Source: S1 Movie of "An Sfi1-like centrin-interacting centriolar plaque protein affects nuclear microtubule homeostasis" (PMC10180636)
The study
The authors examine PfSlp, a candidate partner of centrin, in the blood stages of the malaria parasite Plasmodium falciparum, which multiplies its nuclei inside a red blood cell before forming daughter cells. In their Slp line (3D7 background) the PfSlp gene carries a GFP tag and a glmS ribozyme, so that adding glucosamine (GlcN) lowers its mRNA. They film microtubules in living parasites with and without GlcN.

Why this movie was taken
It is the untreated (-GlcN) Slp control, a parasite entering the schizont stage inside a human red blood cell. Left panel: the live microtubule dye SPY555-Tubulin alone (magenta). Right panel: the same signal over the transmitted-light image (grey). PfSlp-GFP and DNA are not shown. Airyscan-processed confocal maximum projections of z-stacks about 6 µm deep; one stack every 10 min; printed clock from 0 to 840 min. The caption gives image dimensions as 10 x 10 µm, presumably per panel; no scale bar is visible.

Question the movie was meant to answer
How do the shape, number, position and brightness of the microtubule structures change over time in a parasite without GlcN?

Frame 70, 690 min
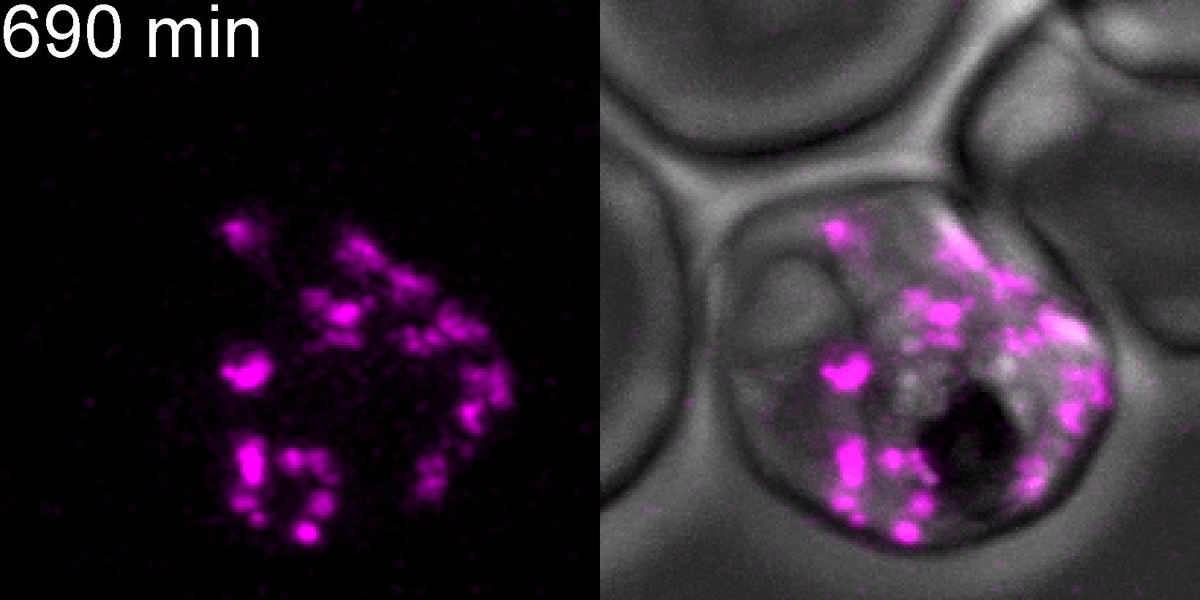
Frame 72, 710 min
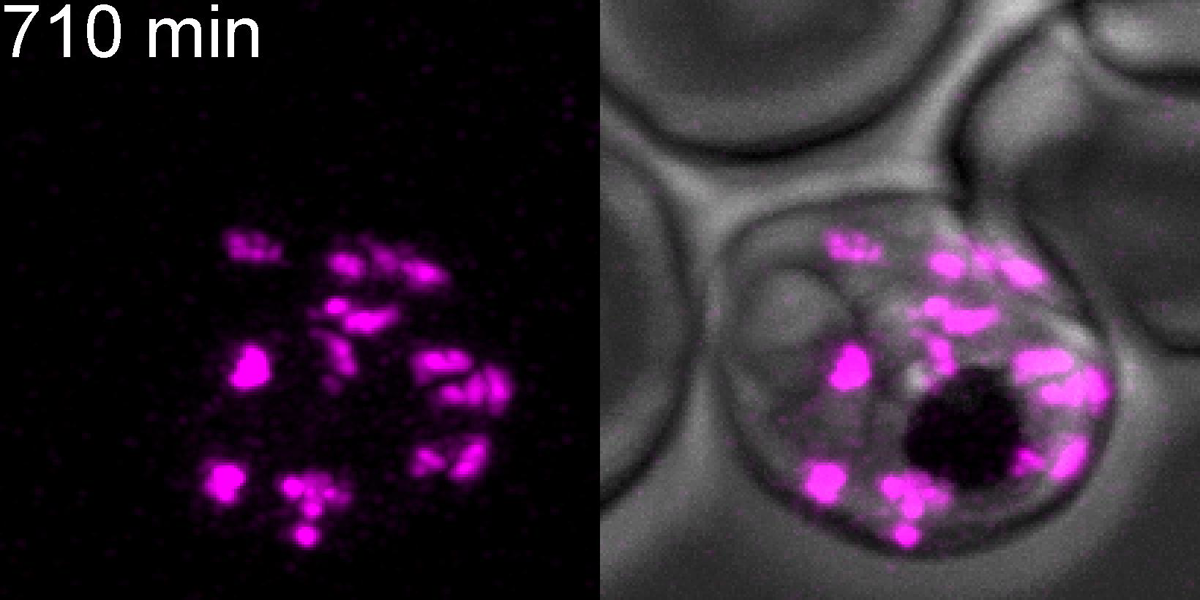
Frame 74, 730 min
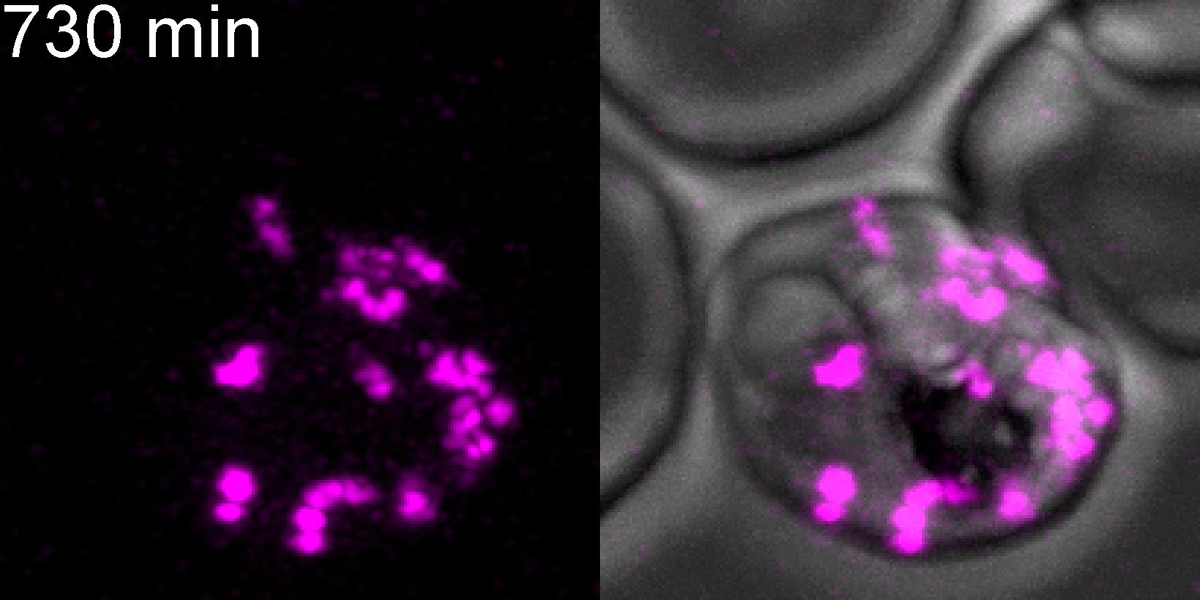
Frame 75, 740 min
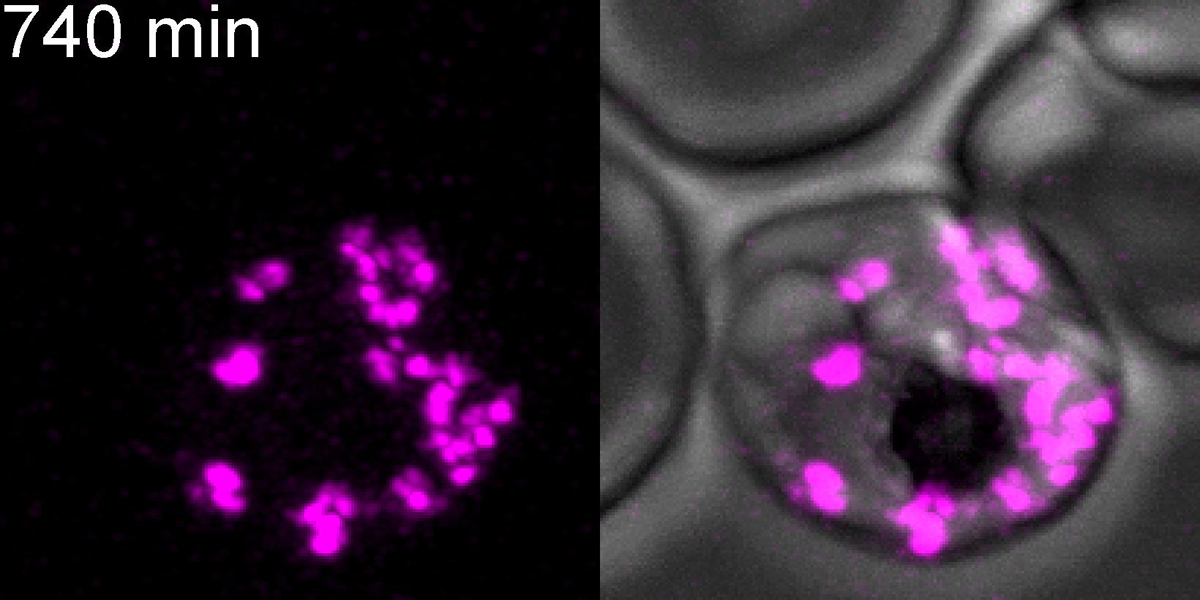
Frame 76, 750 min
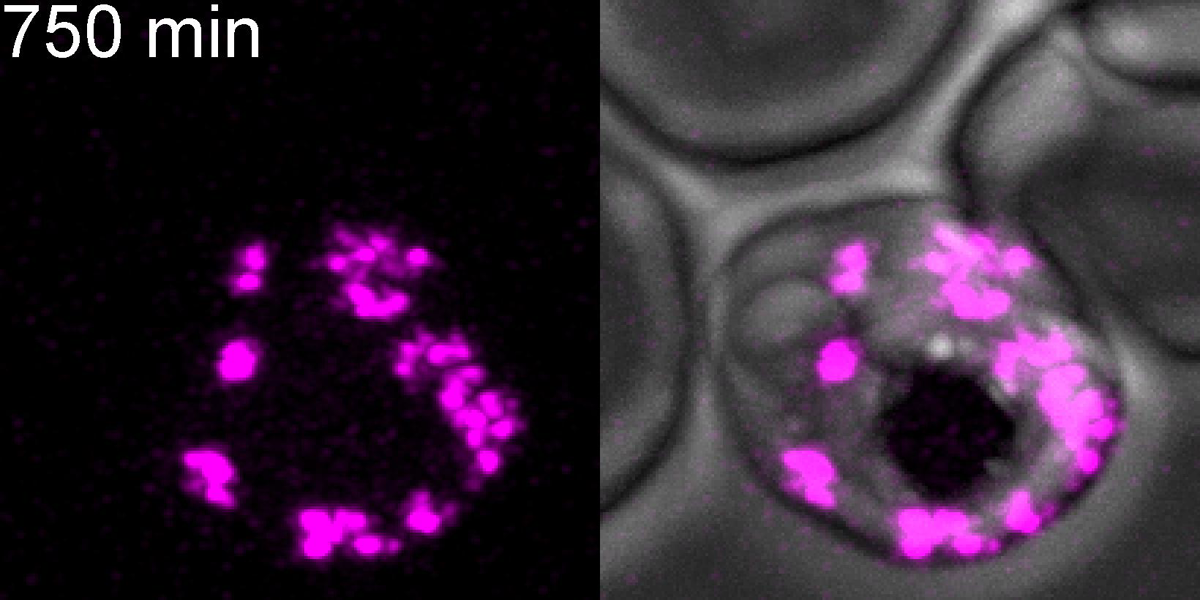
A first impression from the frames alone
Two nuclei stay in dense, early-round-sized spindles for up to about 100 min while the rest of the parasite carries small arrays. Seen: the left body condenses by about 680 min and stays dense through 770 min. The lower-left body stays dense almost as long. Other arrays are small foci or short bars. By 780-790 min the left body has become separate foci. Compact phases were about 60-80 min in round two and 30-50 min in round three. Inference: these nuclei may lag a full round, carry more DNA, or be held by an attachment delay, so one schizont could end with nuclei of different division history. Overlap or replacement by neighbours in projection is possible.

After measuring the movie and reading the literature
One late nucleus keeps a long-lived large spindle
Late in a malaria parasite's multiplication inside a red blood cell, one nucleus (perhaps two) kept a large, dense, spindle-like microtubule body for about 100 minutes, about twice as long as the bodies of the two rounds before it, and a second untreated parasite contained one similar body.

What cannot be tested comes first: the movies are projections without a kinetochore marker, the DNA signal in S4 is clipped, and no wild-type movie reaches this stage. Spindle identity, DNA content and cause therefore stay open.

The malaria parasite multiplies its nuclei out of step, and spindle phases usually shorten from round to round. The first reader saw two dense bodies persist at the left of an untreated parasite. For one it holds. The left body condenses at 680 min, reaches about 0.5 um2 by 700, and opens into roughly three or four foci at 780-800. It moves at most 0.14 um between frames until 760, so replacement is unlikely. By one measure applied to all, it lasted 100 min, against 160 in round one, 70 and 90 in round two, and 40-60 in seven of seven bodies measured in rounds three and four, including its parent at 40. The second, lower-left body touches neighbours, jumps and is mostly two-lobed; it may be two arrays.

Several results weaken the claim. Pixels are clipped and whole-cell signal rises 2.4-fold from 660 to 770 min, so size cannot be compared truly. The left body stands out best at 690-710 min; by 740 crowded clusters equal it. Only one neighbour was isolated enough to serve as a control; it stayed small.

Both left bodies seem to descend from one spindle that extended at 600 min, before other pairs were born at 650-670, through a faint stretch. "Lagging a full round" is thus not supported; an extra or earlier round is as plausible.

In S4, also untreated, one body over DNA stays dense from 680 to 820 min. A neighbouring region persists about as long, although broken into several foci, so this repeat is only partial. The other three movies never get that far.

The paper plots first and second spindles only and dropped DNA data after 450 min partly for possible phototoxicity. Its untreated second spindles range to about 140 min, so 100 min is not abnormal for the line. Electron microscopy already found late schizonts with eleven 2n and two 4n nuclei, while an expansion atlas found near-uniform states in early segmentation.

I conclude that this is probably one real out-of-step nucleus, perhaps two: a live example of known asynchrony. What is left as new is its duration, and a possible lineage link seen once.

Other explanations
1. Projection overlap of two or more arrays (about 20% left, 50% lower-left). For: bilobed outlines, several foci at the end. Against: left body grows from one compact focus and is isolated. Not testable without z. 2. Different nuclei in turn (under 10% left, 25% lower-left). Against: left steps at most 0.14 um to 760 min. 3. Late arrays in general last longer and look larger as tubulin signal rises (about 20%). For: whole-cell signal up 2.4-fold; in S4 a neighbour persists as long. Against: in S1 the 1 isolated neighbour stays small under the same scaling. 4. Phototoxic, dye or tagged-PfSlp delay (about 15%, can add to the best reading). For: authors dropped times beyond 450 min partly for possible phototoxicity; PfSlp knock-down lengthens spindles. Against: neighbours keep dividing or reorganising. 5. Attachment or checkpoint delay: untested. 6. More DNA in that nucleus: untested; S4 DNA is clipped and overlapping.

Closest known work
Nearest: PMC7302870 (opened), Rudlaff 2020, volume EM: one early-segmenting schizont had eleven 2n and two 4n nuclei, another one 4n, fourteen 2n and two 1n; final karyokinesis asynchronous. Same: one or two nuclei out of phase late. Differs: fixed, ploidy inferred from apical buds, no spindle, duration or lineage; it asks for live imaging. PMC10055389 (opened), expansion atlas: virtually all centriolar plaques in a cell share one state at early segmentation, which speaks against. PMC13408688 (opened): live replication lineages, desynchronised by competition, in passages read mainly at two nuclei. PMC10723702 (opened): SPY555-Tubulin to merozoite formation; no per-nucleus spindle time in passages read. PMC10470535 (opened): spindle forms at S-phase onset and its focal signal grows; no late outlier in passages read. PMC9255763 (search only): replication dynamics. Left as new: a live duration for a late out-of-step body, 1 cell plus 1 weaker repeat.

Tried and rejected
Ranking equal discs by signal: left body leads only at 690-710 min. Watershed focus count (13 at 660 to 26 at 780 min): not a nuclear count. Lineage of all nuclei after 660 min: impossible in projection; only 3 of about 8 round-4 bodies measured. DNA around the S4 body: clipped and overlapping. S4 neighbour control failed to separate (160 versus 140 min above 75%). 'Lagging a full round': contradicted by birth times. First reader's 60-80 min for round two and 30-50 for round three: I get 70-90 and 40-60 (60% criterion), so broadly right.

